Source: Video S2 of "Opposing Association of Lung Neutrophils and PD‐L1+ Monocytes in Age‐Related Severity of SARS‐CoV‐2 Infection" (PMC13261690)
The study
The authors infect K18-ACE2 transgenic mice with SARS-CoV-2 through the nose and study neutrophils and monocytes in the lungs, in relation to disease severity and age.

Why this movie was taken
It is one of three live-imaging conditions (non-infected, infected, infected plus anti-Ly6G antibody); this one is infected, day 6 after inoculation. A freshly explanted lung lobe from an ACE2-RGB-Mac reporter mouse was kept at 37°C in oxygenated medium and filmed by two-photon microscopy. Red: neutrophils (mApple only). Cyan: monocytes and alveolar macrophages (mApple, EGFP and ECFP). Green: interstitial macrophages. Gray: lung tissue structures (CARS, according to the caption). Coloured lines: representative neutrophil tracks from Imaris. Single panel. Stacks of five planes (12 µm deep) were taken every 30 s and projected in 2D; the printed clock runs from 0 to 25 min. The file has more frames than this interval implies, so intermediate frames may be interpolated. A scale bar is shown, length not stated.

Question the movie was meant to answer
How do neutrophils behave over time in the lung of an infected mouse?

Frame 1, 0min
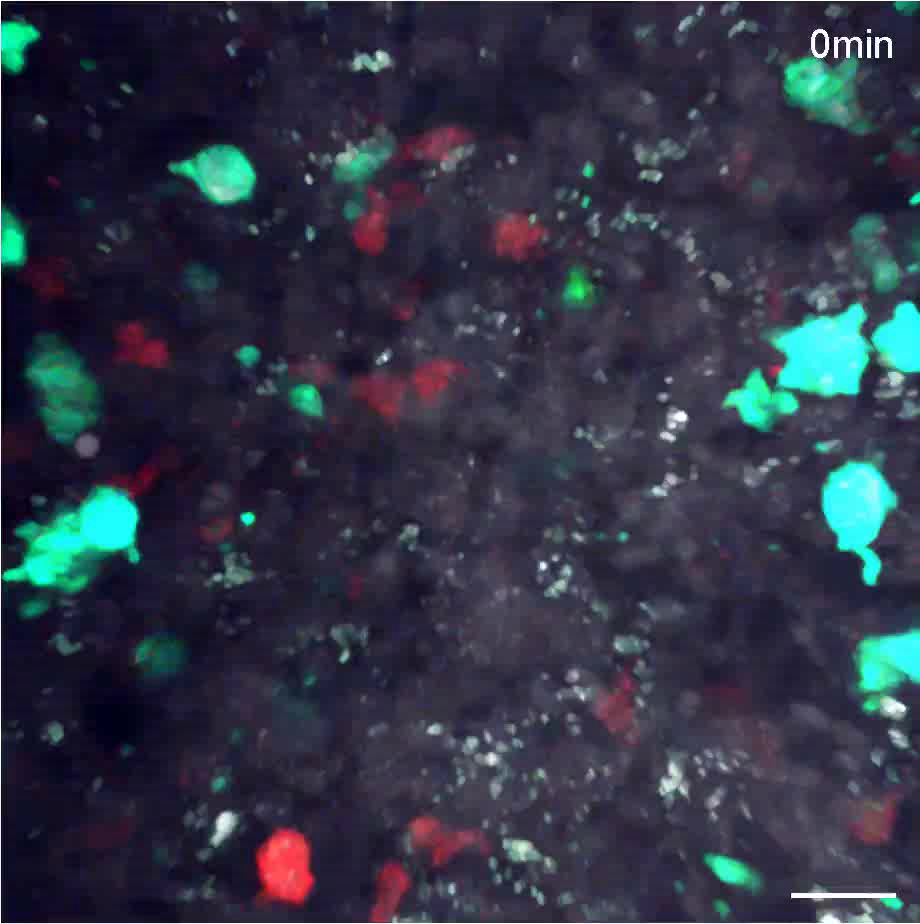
This is living lung from an infected reporter mouse, where human ACE2 driven by the K18 promoter lets SARS-CoV-2 enter epithelial cells. In healthy lung, alveolar macrophages patrol the airspace surface, interstitial macrophages sit in the septa, and many neutrophils wait in the narrow capillaries. Infected epithelium and macrophages typically release chemokines that draw neutrophils and monocytes into the tissue. The explant has no blood flow, so the movie probes how cells already in the lung behave on day 6: whether neutrophils crawl, arrest or gather around other cells.

At time zero, neutrophils carrying only mApple are scattered through the parenchyma, singly and in small loose groups. Several are lobed or elongated, as crawling neutrophils are, while a bright one is compact; the dimmer ones probably lie at the edge of the thin imaged volume. Large cells with the monocyte/alveolar macrophage signature have spiky margins or a single tail, suggesting active or adherent cells, and some neutrophils lie close beside them. Small fluorescent bodies could be cell fragments or processes cut by the imaging volume. Clustered CARS-bright granules are probably lipid-rich, perhaps surfactant stores of type II cells. One frame cannot show motility, nor whether neutrophils are inside vessels or have left them.

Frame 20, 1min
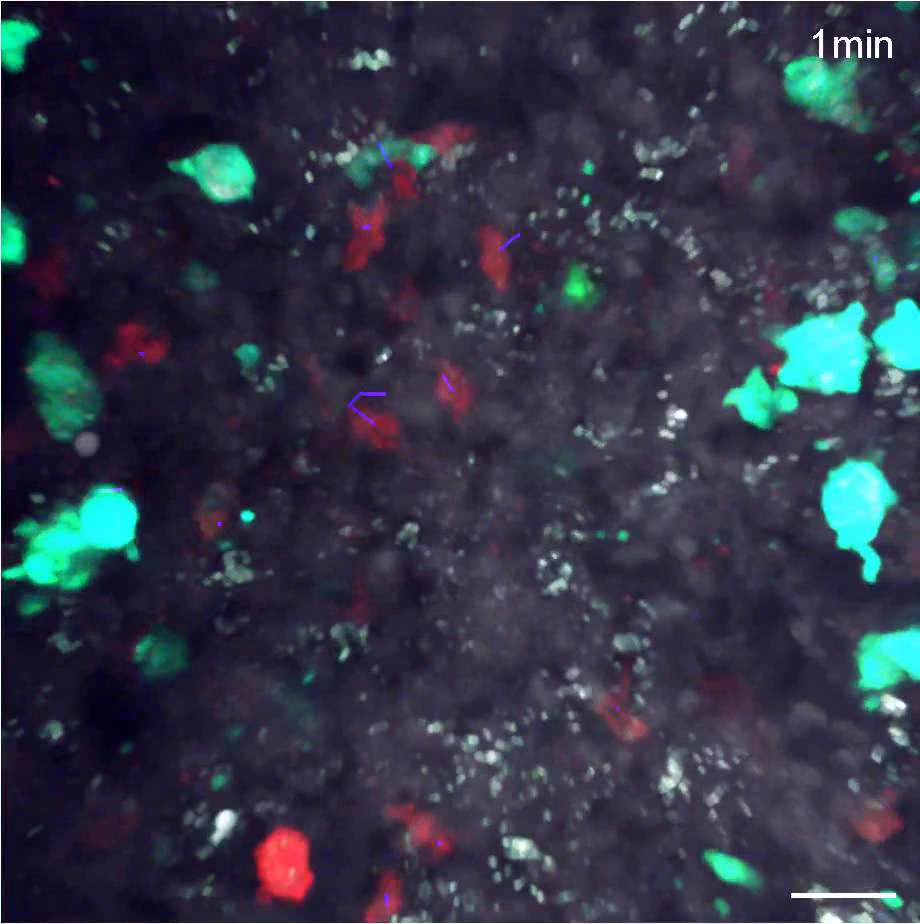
Some neutrophils are crawling actively, while others hold their place. The CARS granules and large macrophages stay put, so this is cell motility rather than tissue drift, and with no blood flow to carry the cells it probably depends on actin-driven protrusion and contraction. The two neutrophils that touched in the middle group have separated, and the one above them has stretched out and moved by roughly half a cell length. Another has become forked, as if probing two routes. One track doubles back, which fits local searching, but a dim neighbouring neutrophil lay beside that cell partway through, so the turn could partly be a tracking mix-up.

The bright compact neutrophil has not moved, perhaps because it is adherent, resting or dying. Smaller monocyte-signature cells are also mobile: one stretches into an arc beside neutrophils, and another fades from view, probably by leaving the thin imaged volume. The large spiky cells keep their outlines, as settled macrophages would. No gathering of neutrophils is evident yet.

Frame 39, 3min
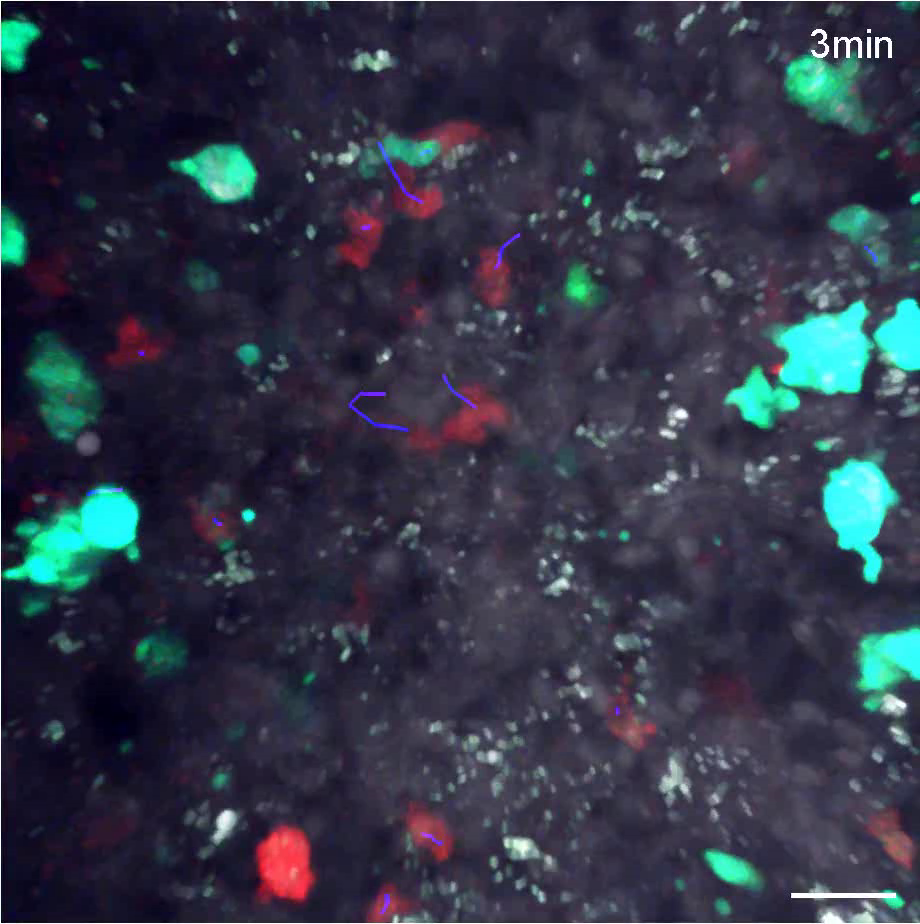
Neutrophils are crawling by different rules within the same patch of lung: some travel, while others only change shape. The middle neutrophil that had turned back keeps its new heading and moves about a cell length. It stretches into a curved band as it closes on a second travelling neutrophil, and the two now touch or overlap. Both follow the rim of the same rounded area, so they are probably guided by an alveolar wall or septal capillary. One cell could also be attracting the other, but a single pair is not a swarm, and the projection could make cells at different depths seem to touch.

The neutrophil that lay against the rounded macrophage at the start has left it. Dim neutrophil signal now appears at the far end of the macrophage cluster and the drawn track leads toward it, so this cell probably crawled along the cluster's edge.

Higher up, a neutrophil slides out from beside the arc-shaped monocyte-signature cell and rounds its leading end, while the monocyte itself shortens. The forked neutrophil beside it loses its fork without travelling far, which fits protrusions being tried and withdrawn by an anchored cell. The large macrophages and compact neutrophil remain in place.

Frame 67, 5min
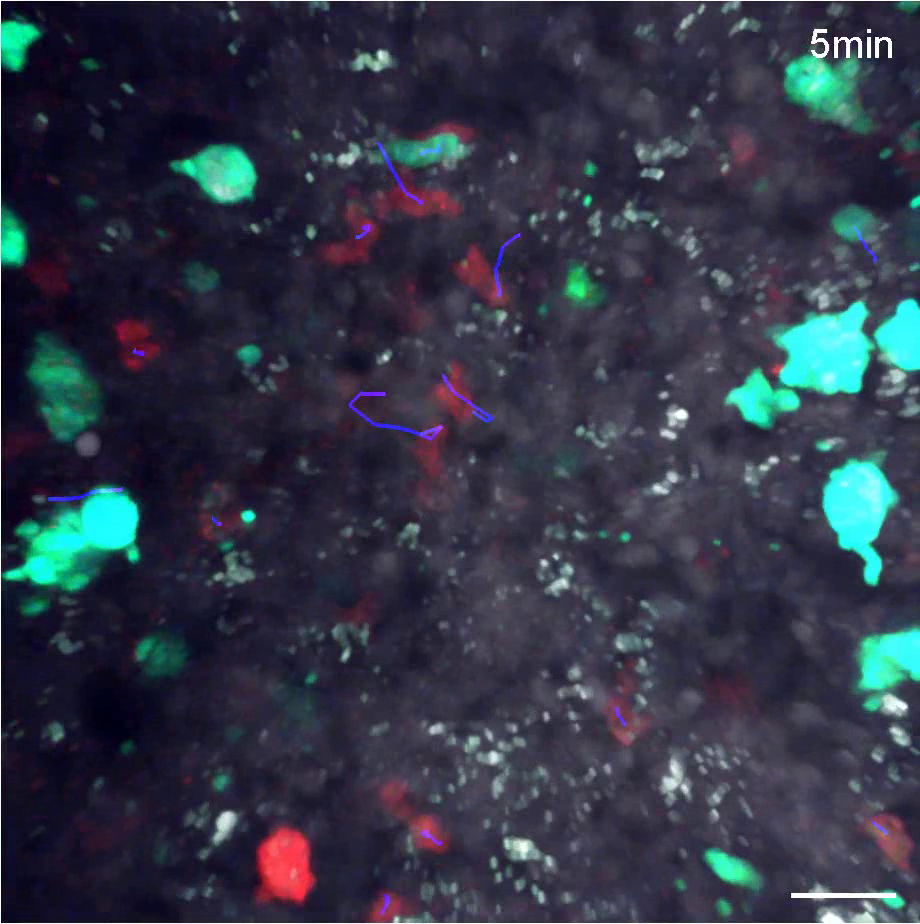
The two middle neutrophils meet briefly and then part, so this contact does not seed a swarm. They overlap until about 4 min, then one sends a long, thin body away from the meeting point while the other draws back along its earlier path. In a swarm, neutrophils that meet typically hold together and relay attractants such as LTB4 to recruit more; the separation here weakens the idea that one was attracting the other. Contact may have repolarised both, or they may be searching shared narrow routes. Because they overlapped, their identities could have been swapped, making the reversal uncertain.

Nearby, the monocyte-signature cell elongates and slides along the neutrophil beside it. The neutrophil below stretches into a band without much net travel, and the formerly forked cell puts out a process on its far side. Another neutrophil becomes wedge-shaped, broad at one end, probably as it repolarises. The large macrophages and compact neutrophil remain stationary.

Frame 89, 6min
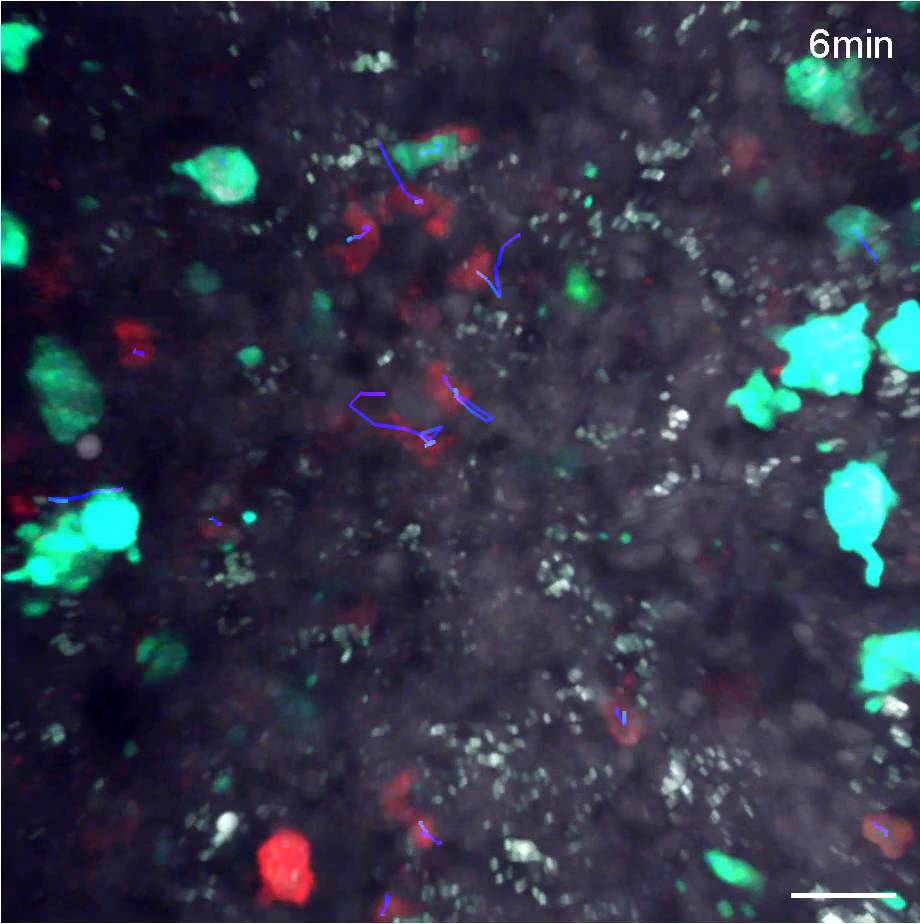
The neutrophils keep switching direction and front over about a minute, so they are searching locally rather than leaving or converging on a target. The lower cell of the middle pair pulls in its long, thin extension and stretches back along the curved rim it had followed earlier. What I described as one cell moving away from the meeting point was therefore mostly a temporary protrusion. The wedge-shaped neutrophil above them reverses course and rounds up, which fits its front collapsing before a new one forms.

The formerly forked cell withdraws its side process and becomes more compact, while the band-shaped one beside it bends into an arch without travelling far. Both probably stay anchored while actin remodels their edges.

A dim monocyte-signature cell appears between these groups, probably by crawling into the thin imaged volume. Neutrophil signal also brightens again at the far end of the macrophage cluster, near the tissue edge, where it had been dim a few minutes ago. The drawn track ends there, so this is more likely the cell that crawled along the cluster, back in focus, than a new arrival. Nothing builds into a cluster, and the large macrophages and compact neutrophil remain settled.

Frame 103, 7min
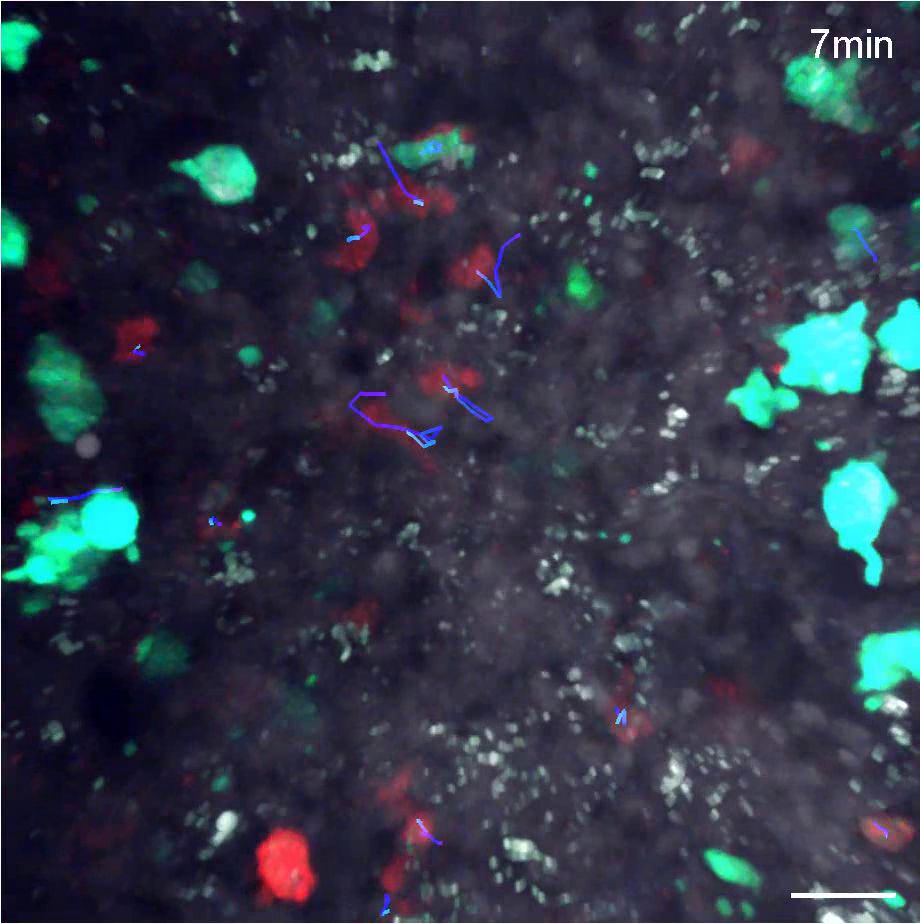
The lower neutrophil of the middle pair commits to its reversal. Much of its body now lies where the leading extension had been, back along the curved rim, and a thin tail trails behind. That supports a polarity switch, with the former front becoming a contractile rear. The other cell of the pair first gathers at one end of its path, then spreads a lobe across its old direction, as if testing a new route.

Elsewhere, remodelling outpaces travel. The arched neutrophil flattens into a band, its neighbour curves, and the rounded former wedge stays put. An isolated neutrophil sends out a thin side process, withdraws it, and spreads into a squarer shape.

Near the lower edge of the field, a neutrophil extends or crawls inward, so a few now lie in a loose line. They may share a capillary or septal route; this is too few cells to call a swarm. The neutrophil at the far end of the macrophage cluster fades again, probably dipping out of the imaged depth, as it seems to have done before.

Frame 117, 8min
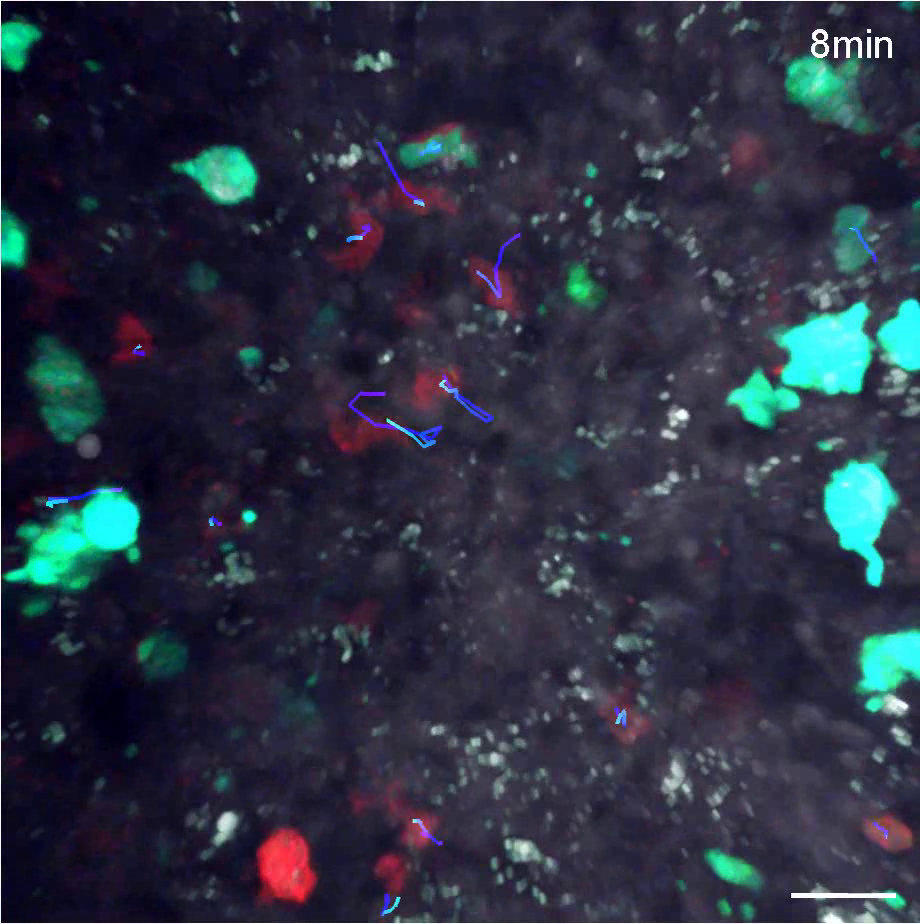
The middle neutrophils now choose one front each and retract the rest. The lower cell completes its reversal: its thin tail shortens and then disappears as the body swells into a broad lobe at the new front, back along the curved rim. This order suits actin pushing the front while myosin contracts the rear. Its partner first bends, keeping both lobes, then draws in one and gathers into the other, so last minute's sideways spread was probably a test of two routes. Both shift to the same side, but they do not rejoin.

The rounded former wedge was only pausing: it stretches, then moves its body back to where it last turned. Retracing a path points to local search or a confining route rather than a steady chemoattractant gradient.

The isolated neutrophil flattens and then becomes triangular without leaving its spot. In the loose line near the lower edge, one neutrophil spreads sideways and another rounds up, with no newcomers and no swarm.

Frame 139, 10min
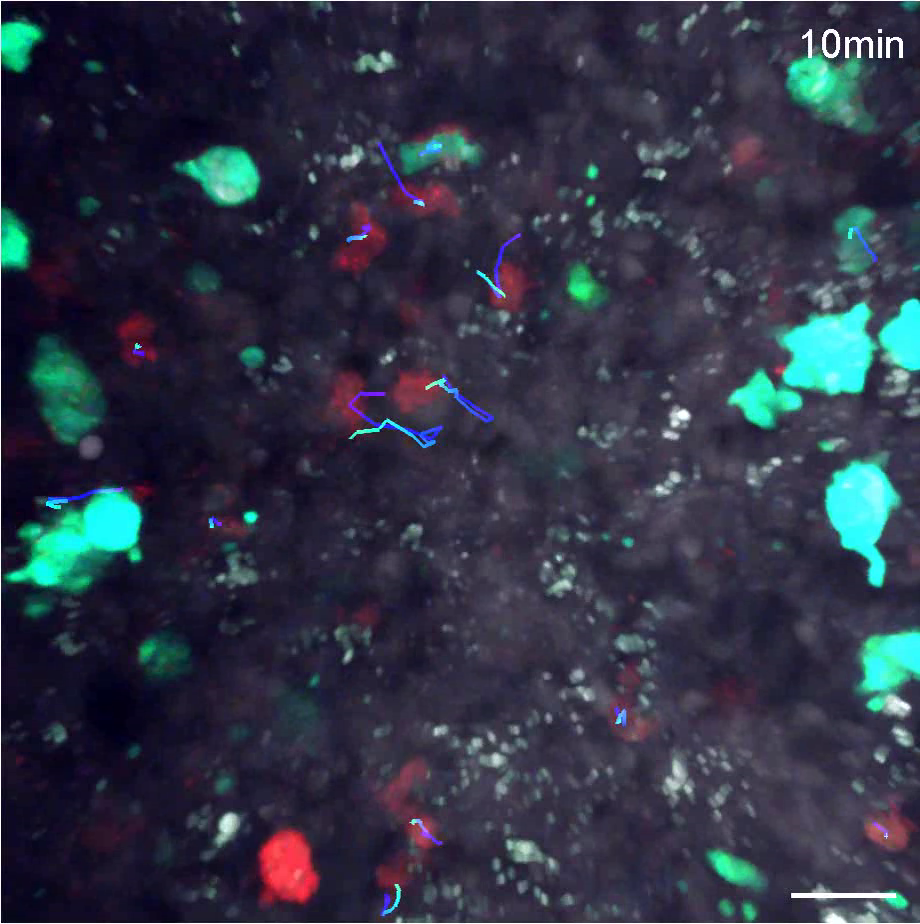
The lower neutrophil of the middle pair turns a corner and retraces its own route, so its reversal was more than a brief protrusion. By 9 min its body stretches around the bend in the curved rim; by 10 min the rear has been drawn in and the cell has gathered near where its track began. Its partner shifts toward it, leaving only a narrow gap. Confinement to a wall or capillary could bring them together again without attraction, and no third cell joins.

The former wedge finishes its return, spreads at its turning point, then narrows upright, probably polarising along its older path. In the loose line near the lower edge, one neutrophil draws in its sideways spread and elongates obliquely.

Another neutrophil extends toward a small body with the monocyte/macrophage signature, perhaps probing a cell fragment, though the contact may be chance. The dim monocyte-signature cell above the pair fades, probably leaving the imaged depth. The large macrophages and compact neutrophil stay put.

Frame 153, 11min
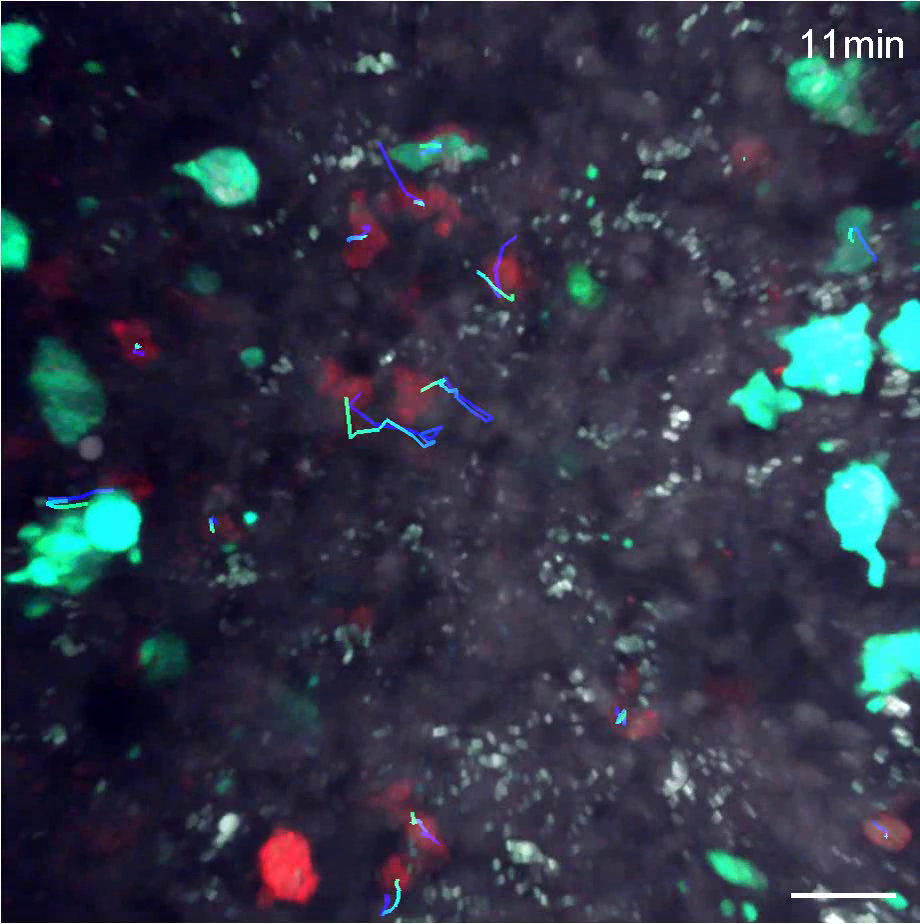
Neutrophils keep exploring the same small territories, but the lower cell of the middle pair now tries a new direction. Its body holds near the turn while it pushes a lobe outward, away from its partner and beyond the recent path. The partner narrows and extends downward instead of following, so their closeness has still not become a lasting clump. Each probably has its own actin-driven front, although both could be bending around the same alveolar wall.

Beside the clustered macrophages, a small patch of neutrophil signal grows into a clear body and spreads over the rounded one. The drawn track treats it as the cell that had crawled to the cluster's far end, now returned. That cell was nearly lost from view in between, and this one emerges at the opposite shoulder of the macrophage, so a second neutrophil rising into focus is also possible.

The isolated neutrophil sends a process outward from a fixed body. The arc-shaped monocyte-signature cell lengthens into a spindle while the band-shaped neutrophil below it arches again. In the loose line near the lower edge, the uppermost neutrophil shortens and its neighbours elongate, with no sign of recruitment.

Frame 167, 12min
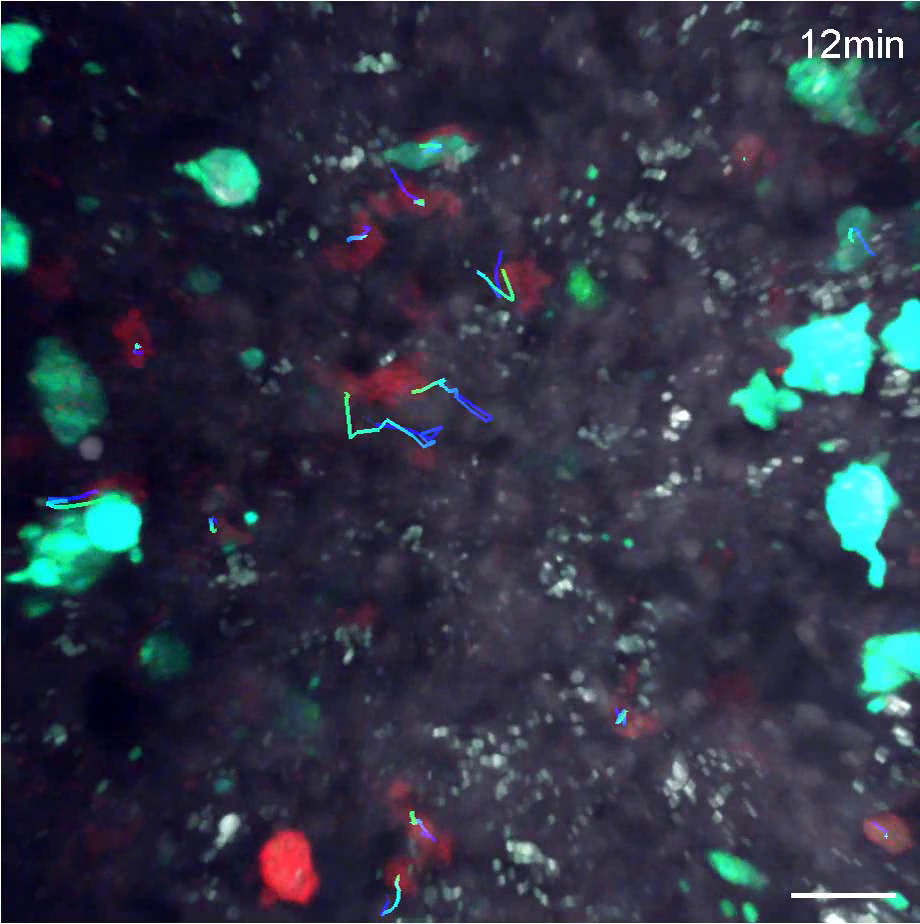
The two middle neutrophils meet again. First they join through a narrow bridge, then about 30 s later they draw into one elongated mass that is densest between their former positions. The lower cell's outward lobe fades as this happens, so that new direction was another brief trial. Renewed contact makes mutual attraction somewhat more plausible than I allowed, but a shared narrow route or overlap in depth would look the same. No third cell joins, and their identities can no longer be separated.

The former wedge broadens away from its old path, probably opening a new front. In the upper group, the formerly forked neutrophil withdraws its upper process and pushes out a lower one, while its arched neighbour flattens. The isolated neutrophil retracts its outward process and becomes upright around the same spot. All three fit actin remodelling with little net travel.

The neutrophil on the rounded macrophage stays and spreads along its edge, reaching toward the macrophage's other shoulder. Whether this contact has a function is unclear.

